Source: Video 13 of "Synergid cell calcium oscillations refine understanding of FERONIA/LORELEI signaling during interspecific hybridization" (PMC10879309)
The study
The authors use confocal time-lapse imaging of a calcium sensor in Arabidopsis thaliana synergid cells, the cells flanking the egg, to study how they respond to pollen tubes from the same species, other species or mutants.

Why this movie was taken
It demonstrates the hand dissection, called "Further-In-Vivo", used to prepare pistils for that imaging. It is a methods recording in a single colour view, apparently through a light microscope, with no fluorescent readout described. In the paper's protocol, pistils are emasculated 24 h before dissection, pollinated, left 45 min, and dissected onto a pad of agarose pollen growth medium in a 35 mm glass-bottom dish. The genotype of the pistil shown is not stated. The printed scale bar reads "200pixel", so no physical length is known. No clock is printed and the playback speed is not stated; many frames are duplicates. The first and last frames show only a brown, mostly featureless field.

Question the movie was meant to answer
How is the pistil handled and opened, and how are its parts arranged at the end?

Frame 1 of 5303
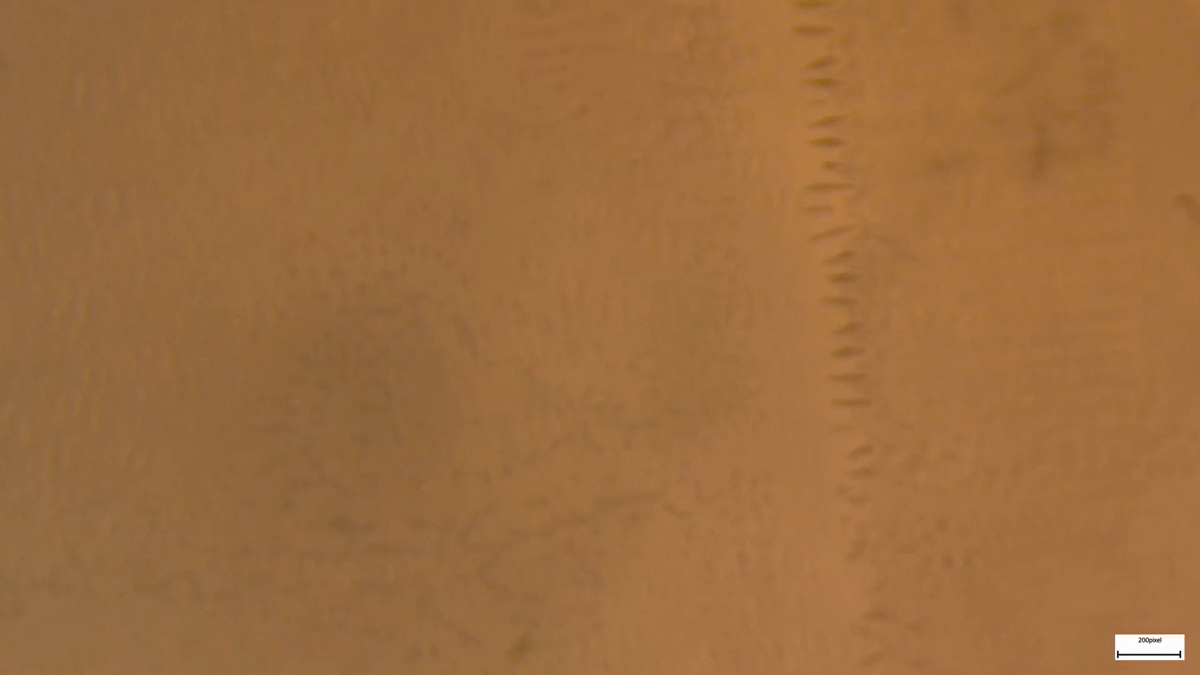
An Arabidopsis pistil is two fused carpels: a stigma that catches pollen, a short style, and an ovary whose two walls (valves) enclose rows of ovules on either side of a central septum. In normal fertilization, pollen tubes grow through the stigma and style into the septum's transmitting tract, emerge near an ovule, climb its stalk (the funiculus) and enter the micropyle. There the two synergids beside the egg attract the tube. As it arrives, their cytosolic calcium oscillates, and FERONIA and LORELEI at their surface help to make the tube stop and burst.

The valves hide all of this, so the dissection has to expose the ovules while keeping enough of the stigma, style and septum for tubes to arrive by something close to their natural route. By the protocol, tubes would have had about 45 minutes after pollination and would probably still be in the upper pistil when it is opened. This movie can show the handling and opening, but not calcium.

No pistil is in view yet: I can identify no stigma, valve or ovule. The ladder of short marks and the faint creases have no recognizable plant anatomy and are probably texture in the working surface, so this frame says nothing about the tissue's condition.

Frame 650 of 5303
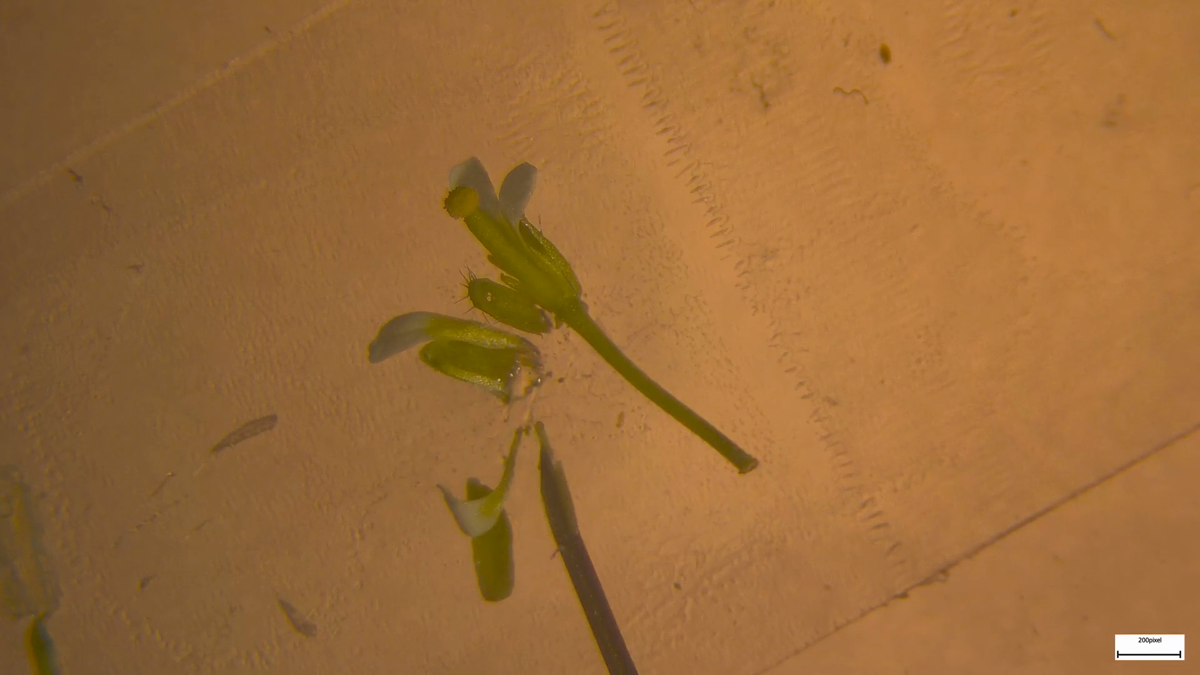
The pistil is being freed from its flower and is still closed. A whole flower on its stalk (pedicel) came into view, its green, hair-bearing sepals wrapped around white-tipped petals. A fine-pointed tool then moved in, and several sepals and petals now lie detached beside the flower. A few remain at its base, but the rounded stigma and much of the green ovary are uncovered. The smaller flower reflects lower magnification, not shrinkage.

In Arabidopsis, sepals and petals attach to the receptacle below the ovary, so they can be pulled away without cutting the valves. I see no clear anthers, which fits the protocol's emasculation; removing them keeps self pollen off the stigma. Pollen grains cannot be resolved, so pollination is not confirmed here. Any tubes would be hidden inside. The pedicel probably serves as a handle, sparing the stigma and style that tubes must cross.

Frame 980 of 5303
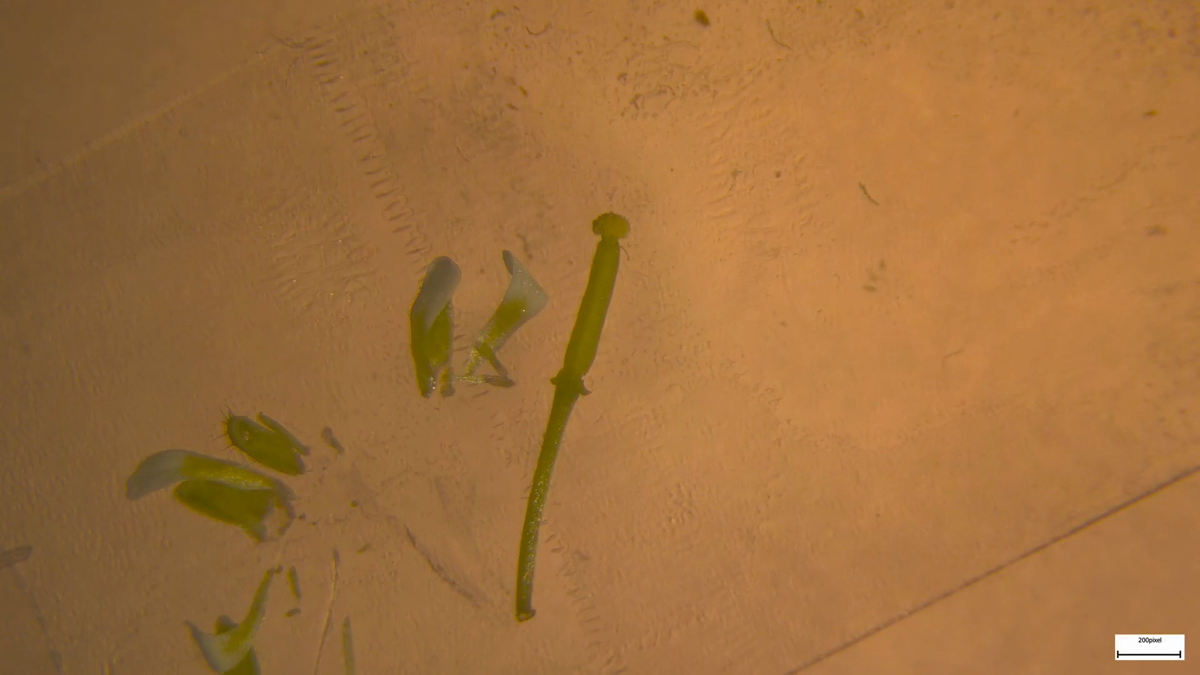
The pistil now stands bare on its pedicel, and its ovary still looks closed. The tool worked at the receptacle and pulled away the remaining sepals and petals, which lie beside it, while stigma, ovary and pedicel stayed together as one piece. That fits flower anatomy: sepals and petals join the receptacle through narrow bases, whereas the ovary sits on it by a broad base. In Arabidopsis, these organs normally shed days after pollination through cell separation in their abscission zones; here they were pulled off. The small projections left below the ovary are probably torn bases or stamen stumps.

The pedicel curved strongly during handling, then lay nearly straight without snapping, so it remained flexible, probably because its cells are still hydrated and turgid. The rounded stigma joins the ovary through a short, narrower style. I see no cut along the valves, so the tubes' route is probably intact, and the ovules remain hidden.

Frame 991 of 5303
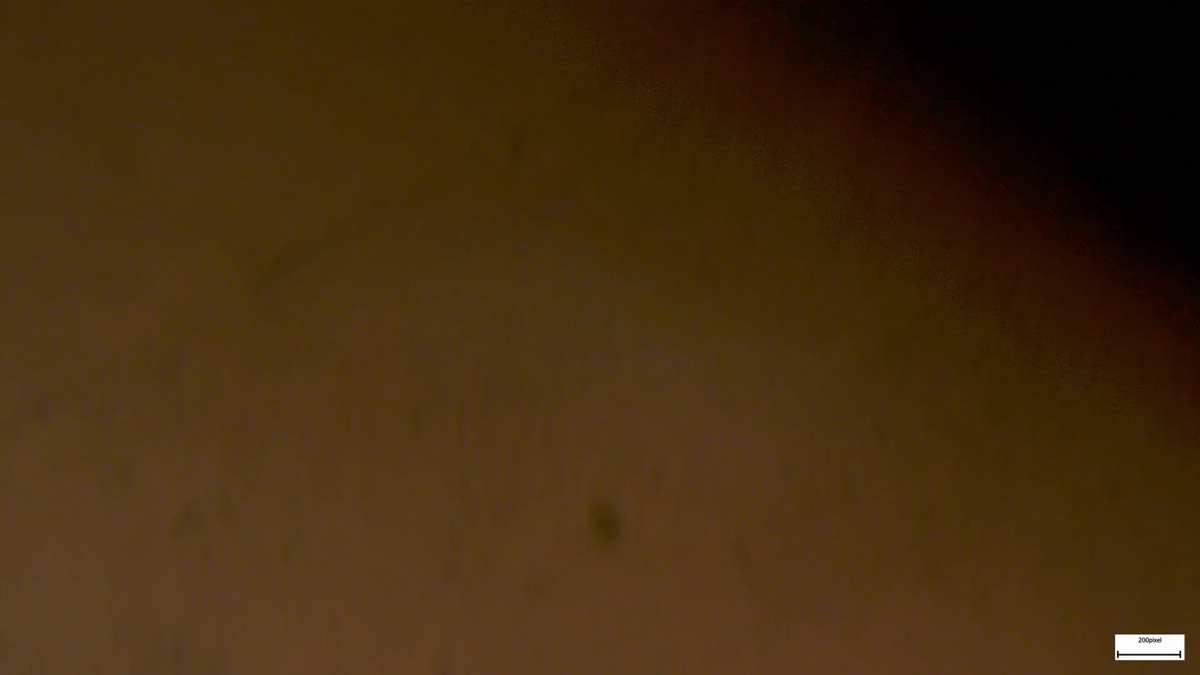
The pistil is out of view, so this interval shows no change in the tissue. Within a few frames the bare pistil and its detached sepals and petals give way to a dim, unfocused field in which I can identify no stigma, ovary or ovule. The break is too abrupt to be a tissue response; it is probably a scene change, refocusing or repositioning. The small blurred speck cannot be identified as plant tissue.

The last clear view, of a closed ovary still joined to its stigma, remains the best evidence of the pistil's state. Cut from the plant, a pistil no longer receives water through the pedicel, so its papillae and any tubes inside would depend on stored water until it is placed on moist medium. The protocol's agarose pad would provide that, but I cannot tell whether the pistil is being transferred now.

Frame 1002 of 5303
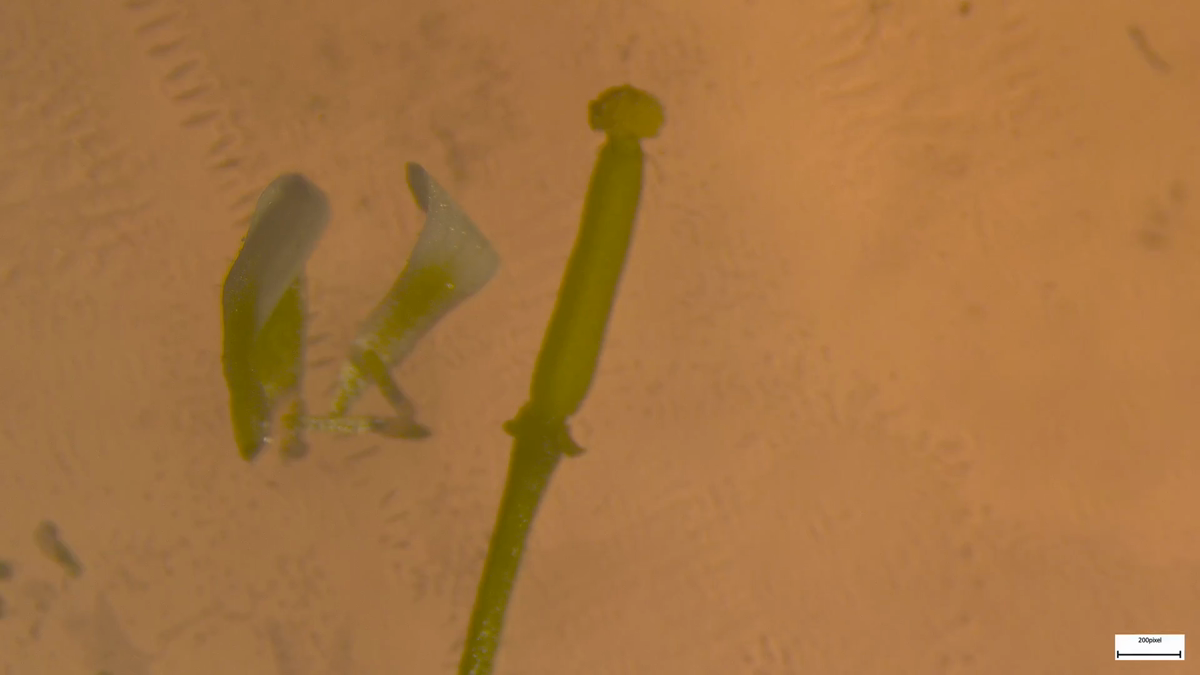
The pistil is back in view and still closed: stigma, short style, ovary and pedicel remain one continuous piece, with no slit along the valves. The detached sepals and petals still lie beside it, so the dim interval was probably a change of magnification or focus, and the pistil had not been moved to a fresh pad.

This closer view shows the ovary's anatomy better. A faint lengthwise line along it may be a valve margin, where the valve meets the replum, the outer edge of the septum. In Arabidopsis, ovules attach along the septum's margins just inside the replum, so a cut here would have to lift the valve without tearing the stalks that tubes climb. The stigma flares wider than the style, as expected for a mature pistil with extended papillae, though individual papillae and pollen cannot be resolved. The ovary is still slender, consistent with little or no fruit growth, which follows fertilization.

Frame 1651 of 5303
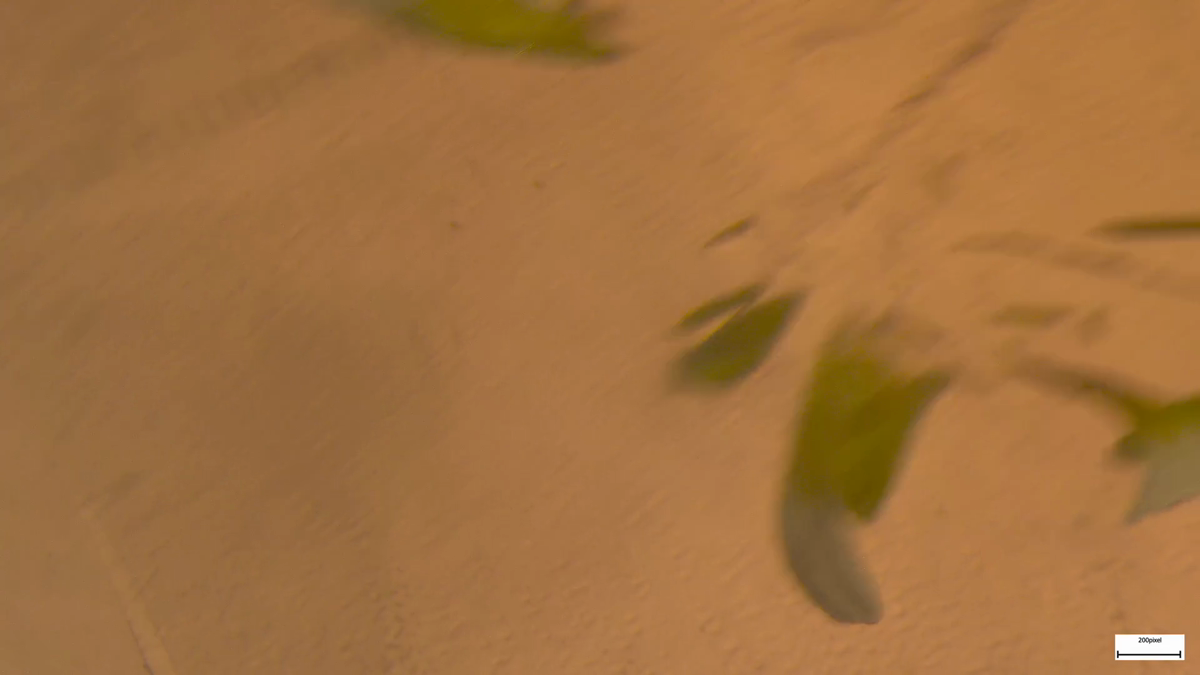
The ovary wall is being worked along its length while the pistil still looks closed. The tool's tip first presses into the groove between ovary and receptacle, then against the ovary's other end, just below the style. After pistil and detached petals swing round together, the tip returns to the style end and is drawn along the whole ovary to its base. A lengthwise pass like this is probably a shallow scoring cut near the margin of a valve, with the two end contacts marking or starting the crosswise cuts that would let the valve lift.

I see no tissue part along the tip's path, so a cut is an inference and the ovules remain enclosed. Depth would matter here: the wall has to be cut without reaching the ovules beneath it, and at the style end without crossing the tissue tubes use to enter the septum.

In other Arabidopsis tissues wounding sets off calcium waves (in roots, PMC12187931), so the handling could disturb the calcium later measured in synergids, which this movie cannot show. By the end the pistil is out of view among blurred floral parts, so its state there cannot be judged.

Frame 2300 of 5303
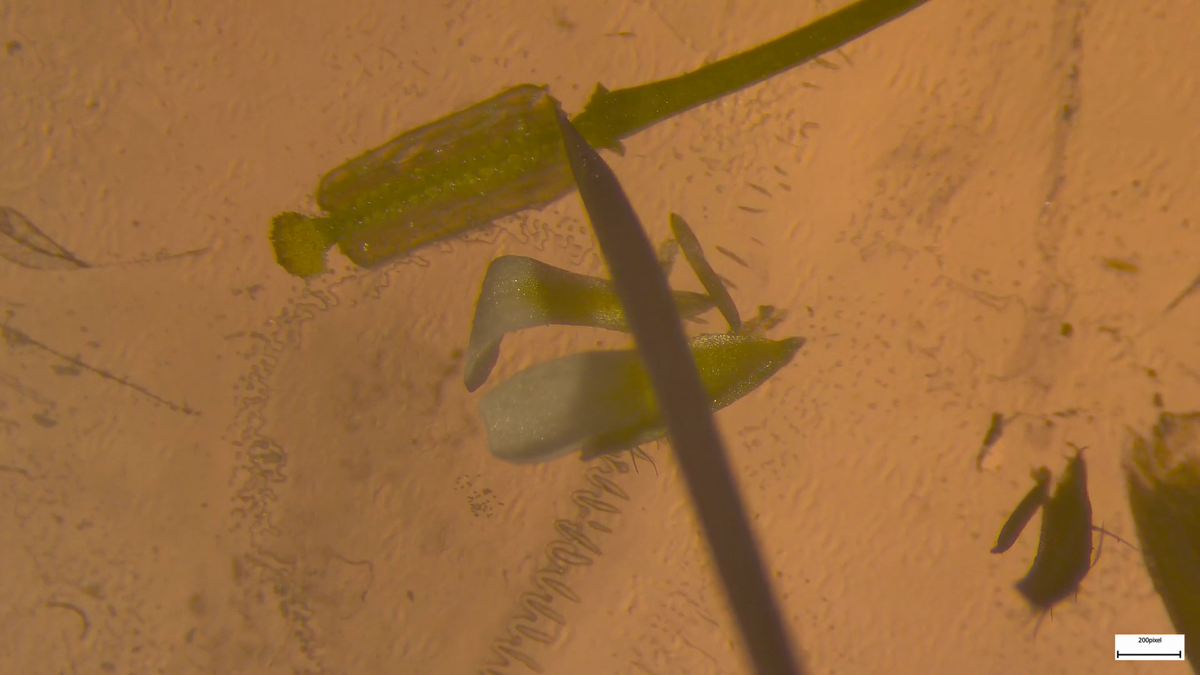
The ovary has now been opened, one valve edge at a time, while the stigma, style and central tissue still appear connected. The pistil first returned apparently closed, and the tip was drawn along it from base to style, which probably scored or deepened a cut beside the replum. From the ovary's base the tip then lifted one flank and worked up toward the style until that whole side lay open; after the pistil was turned, it did the same to the other side. The ovary became much broader because valve tissue folded outward, not because it grew. The flaps stay spread when the tool is withdrawn, and their free shoulders beside the style show that the valves were also released at the top.

The bumpy central strip is probably the replum and septum with ovules alongside, although I cannot resolve individual stalks. Cutting beside the replum would spare the transmitting tract inside the septum, leaving tubes a route down from the style. The base joins the receptacle only narrowly, but tubes come from above, so damage there matters less to them. Opened ovules lose the humid chamber around them and could dry quickly, which is why moist agarose would matter.

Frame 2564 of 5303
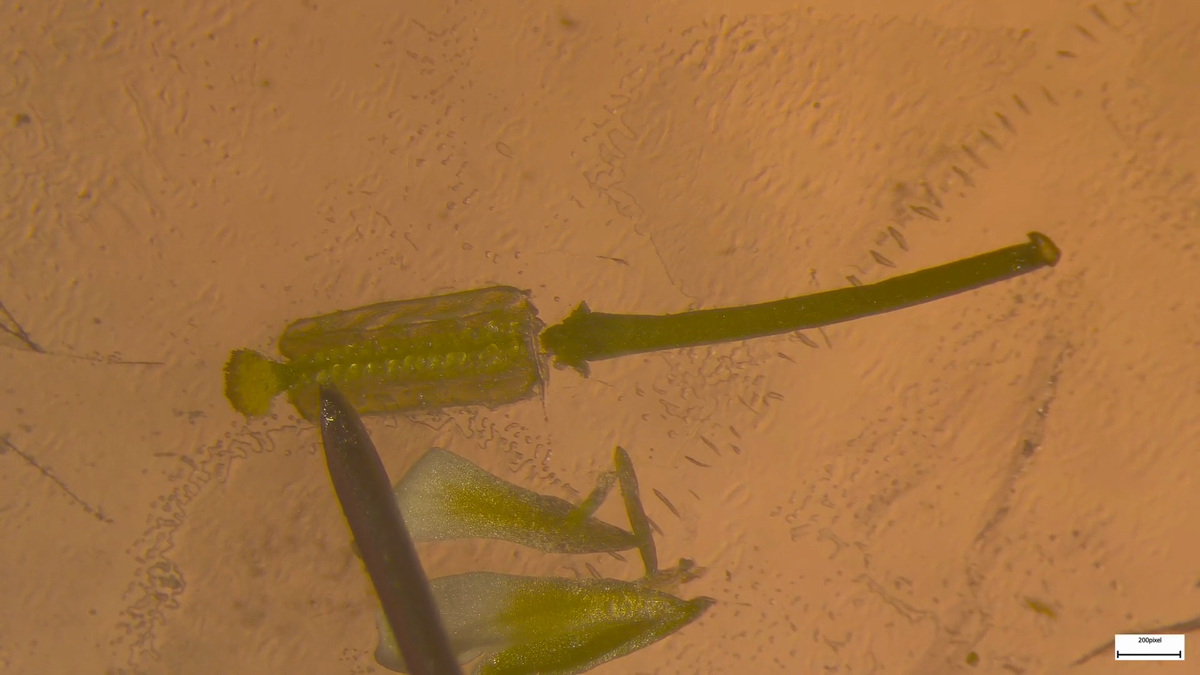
The opened ovary is now presenting its ovules. With the valves still spread, the tool's tip travels from the ovary's base toward the style along the border between central strip and one valve. Behind it, evenly spaced beads become clearer along the strip. Their size, spacing and position fit a row of ovules on the septum's margin, strengthening the earlier identification. The tip is probably pressing the valve outward or freeing its last attachments beside the replum; I see no ovules scraped off, though funiculi remain too small to judge.

The valves stay flat, perhaps adhering to the surface. At the base, the ovary ends in a ragged transverse edge beside the receptacle's rounded tip, so it is probably severed or nearly so, more completely than I described before. That would remove the pedicel's support but spare the stigma, style and septum, which still look continuous. Tubes could therefore still descend to these ovules, whose buried synergids cannot be seen here.

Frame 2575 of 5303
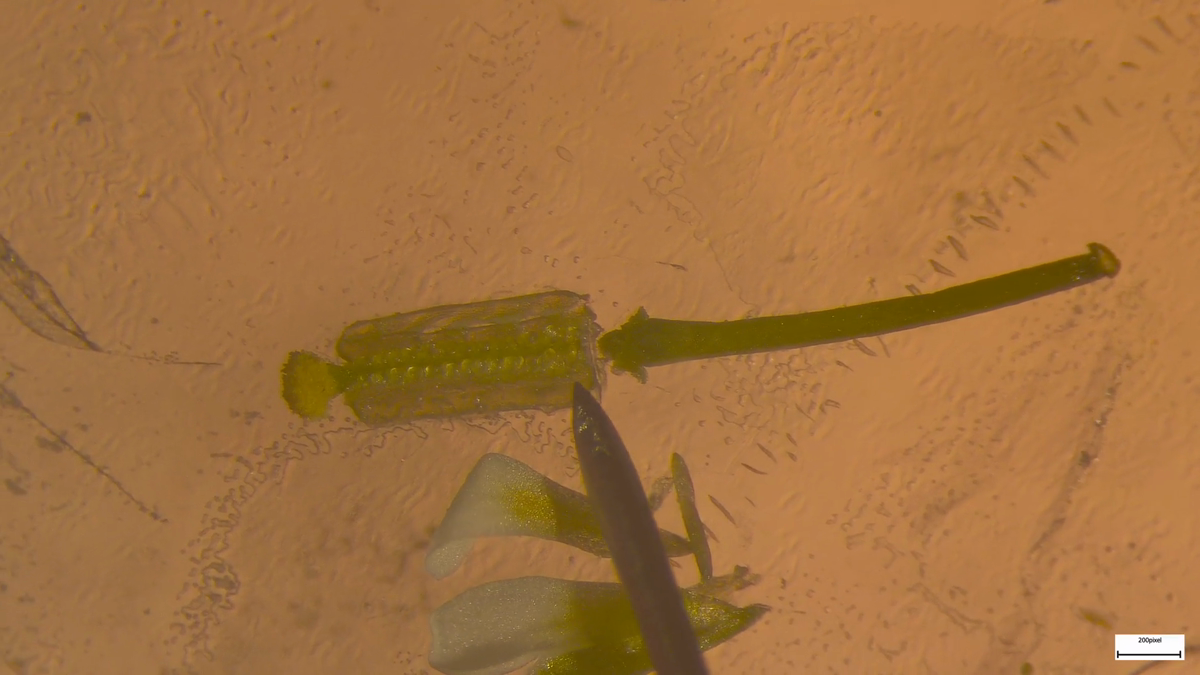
The opened ovary holds its arrangement while the tool moves back from the style end to the base of the same valve. The stigma, ovary, receptacle and detached petals all shift together, so the surface or view moved rather than the tissue. The valves stay spread with no tool near the style, so they aren't being held open there; they have probably lost their springiness or are sticking to the moist surface.

With the tool off the style end, the beaded row runs along nearly the whole ovary, with a less distinct row across a dark midline continuous with the style. That midline is probably the replum, the septum's near edge, with ovules on each side. The valves may still be hinged to the opposite replum underneath. I see no gap in the clearer row where the tip passed, so most ovules there probably stayed attached. The ovary-receptacle gap hasn't widened, so whether the base is fully severed remains open.

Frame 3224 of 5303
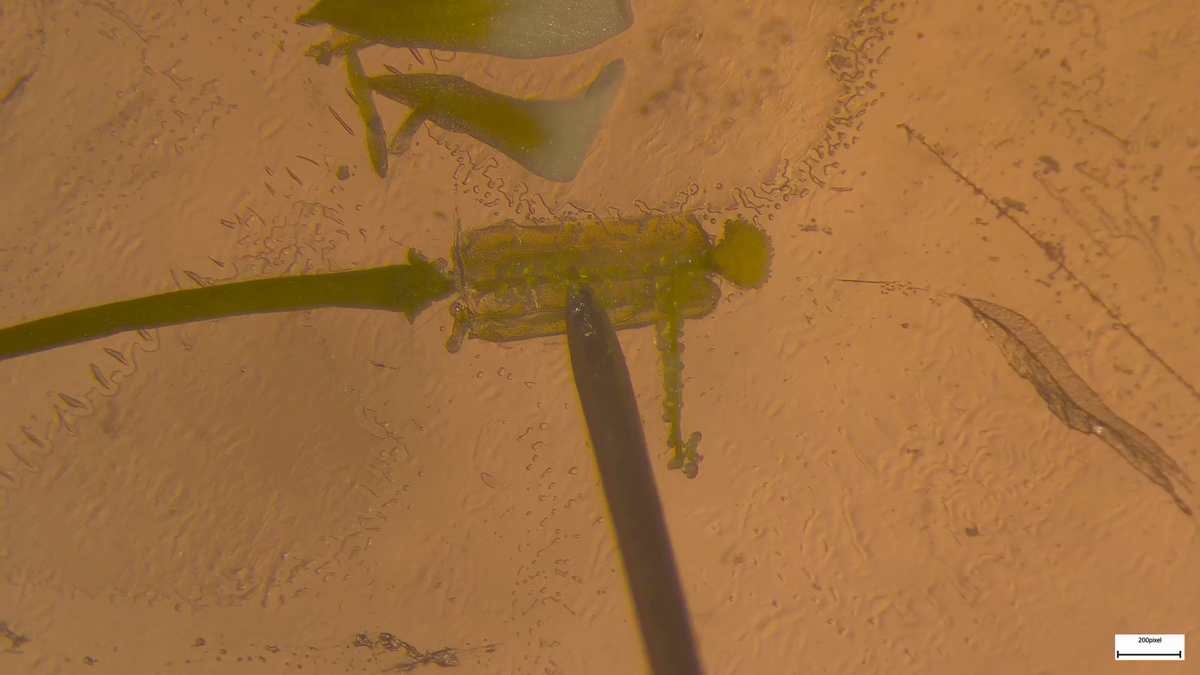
A row of ovules has been peeled out of the opened ovary and laid across a valve onto the surface. The tip first ran again along the border of the clearer bead row, from base to style, then worked across the row's base; these passes probably cut the tissue holding the row. After pistil and petals swung round together, two forceps tips closed on the row's base end and pulled it away from the ovary. The row came free progressively toward the style, as a thin, beaded strand still joined just below it. The strand is probably one placenta with some replum and septum attached. Its many ovules moved with it, so most of their stalks held.

My earlier reading of a continuous septum no longer applies, because the central tissue has been at least partly split. Tubes could still reach these ovules if the strand's upper junction includes intact transmitting tract, which I cannot resolve. Lying clear of the valves, the ovules should be easier to image.

Other ovules remain along the ovary's midline. The single tip then worked there, and at the base it dragged out a small lobed piece, perhaps dislodged ovules or wall tissue, before moving up the midline again.

